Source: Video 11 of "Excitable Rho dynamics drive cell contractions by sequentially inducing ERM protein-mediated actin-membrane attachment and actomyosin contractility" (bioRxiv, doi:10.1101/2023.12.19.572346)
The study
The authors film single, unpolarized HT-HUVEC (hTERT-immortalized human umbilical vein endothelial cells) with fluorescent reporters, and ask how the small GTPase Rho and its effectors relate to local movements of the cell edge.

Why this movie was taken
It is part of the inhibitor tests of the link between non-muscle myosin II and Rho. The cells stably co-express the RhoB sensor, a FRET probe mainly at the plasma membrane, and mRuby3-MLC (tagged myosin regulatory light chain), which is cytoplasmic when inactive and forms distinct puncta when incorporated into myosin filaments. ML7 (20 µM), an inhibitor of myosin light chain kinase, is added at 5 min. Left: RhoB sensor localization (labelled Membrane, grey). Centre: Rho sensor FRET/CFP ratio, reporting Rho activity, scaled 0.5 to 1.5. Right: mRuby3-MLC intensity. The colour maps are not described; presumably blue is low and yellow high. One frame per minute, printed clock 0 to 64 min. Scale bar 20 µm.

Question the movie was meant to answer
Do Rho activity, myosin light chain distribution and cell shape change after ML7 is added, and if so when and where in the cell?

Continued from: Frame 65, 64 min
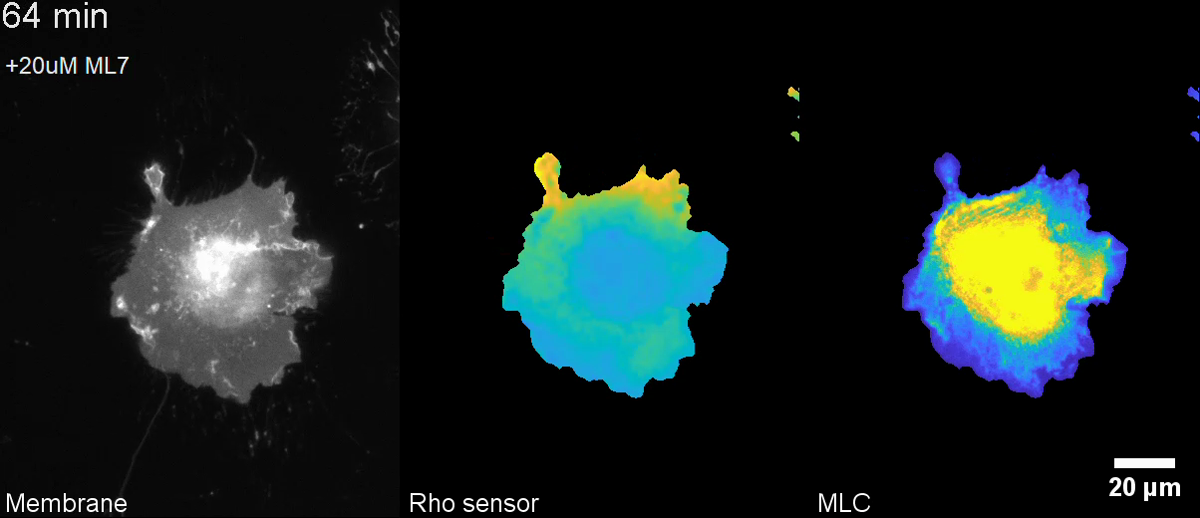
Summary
In this endothelial cell, active Rho can drive myosin II through ROCK, while MLCK supplies a second, Ca²⁺-dependent input that ML7 should block. At 0 min the cell is spread, with MLC-rich stress fibres and moderate Rho. At drug addition, Rho jumps across the cell, peaking at 6 min, and one corner collapses. By 14 min high Rho remains mainly at corners and side margins, while stress fibres persist and an MLC arc lines one end. The cell draws in strongly, leaving retraction fibres, and by 28 min has lost about half its area. Mean Rho is then back near baseline and MLC saturates the body, probably mostly through thickening, since total MLC signal hardly changes to 24 min. Edge bundles blur around 35–37 min, but new ones form by 43 min. Area then stays nearly level while margins cycle: low-Rho, MLC-poor lamellae advance, probably by Rac-driven actin growth, then many become Rho-high and retract. From 61 to 64 min the cell respreads slightly on most sides while one margin contracts. The neighbour shrinks from 6 min, collapses at 11 min, respreads, then withdraws again.

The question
Partly answered. All three readouts change after ML7. Rho rises cell-wide from 5 min, peaks at 6 min, fades first in the centre, returns near its starting mean by about 28 min, and later appears mainly at retracting corners and margins (51, 64 min). MLC shifts from long stress fibres (0, 14 min) to a saturated body with peripheral arcs (30, 51 min), and arcs still form at 61–64 min. The cell shrinks mainly between 6 and 28 min, then changes shape at nearly constant area, regaining only about a tenth by 64 min. The movie cannot attribute these changes to MLCK loss: it has no matched vehicle control, the baseline is short and one side was already drawing in, the field shifts as drug is added, and MLC phosphorylation is not measured. An untreated cell from the same study cycles Rho and MLC at its edges in the same way but keeps its area within about 8% for nearly 50 min, so cycling itself does not need the drug. Saturation also hides filament loss centrally.

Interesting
1. Rho often precedes an MLC arc, then fades as the arc strengthens (10–14, 40–43, 61–64 min). Assembled myosin might locally dampen Rho, as myosin does in other cells by inhibiting GEF-H1 (PMC7710677), or Rho might simply be a brief trigger. I am moderately confident of the order, though not of its cause; the first case sits on a cell-wide Rho rise, and at 46 min faint MLC came first. Edge-tracked cross-correlation, then local optogenetic Rho activation with or without ROCK inhibition, would test it.

2. Stalked lobes turn Rho-high with little MLC of their own (46, 56, 63 min). Adjoining cortex may pull them in, while Rho acts there through formins. Confidence is moderate, since thin lobes give weak MLC signal. A volume marker, phospho-MLC staining and laser cutting at the base would help.

3. The cell loses half its area within about 23 min of ML7 and then holds that size, although one kinase that drives contraction is inhibited. The early Rho surge acting through ROCK may power this: in the same study, a cell given a ROCK inhibitor loses its stress fibres within minutes and grows larger. Confidence is low, with one cell per condition. Vehicle, ML7 washout and ML7 plus Y-27632, with traction force and paxillin imaging, would distinguish drug effects from spontaneous contraction.

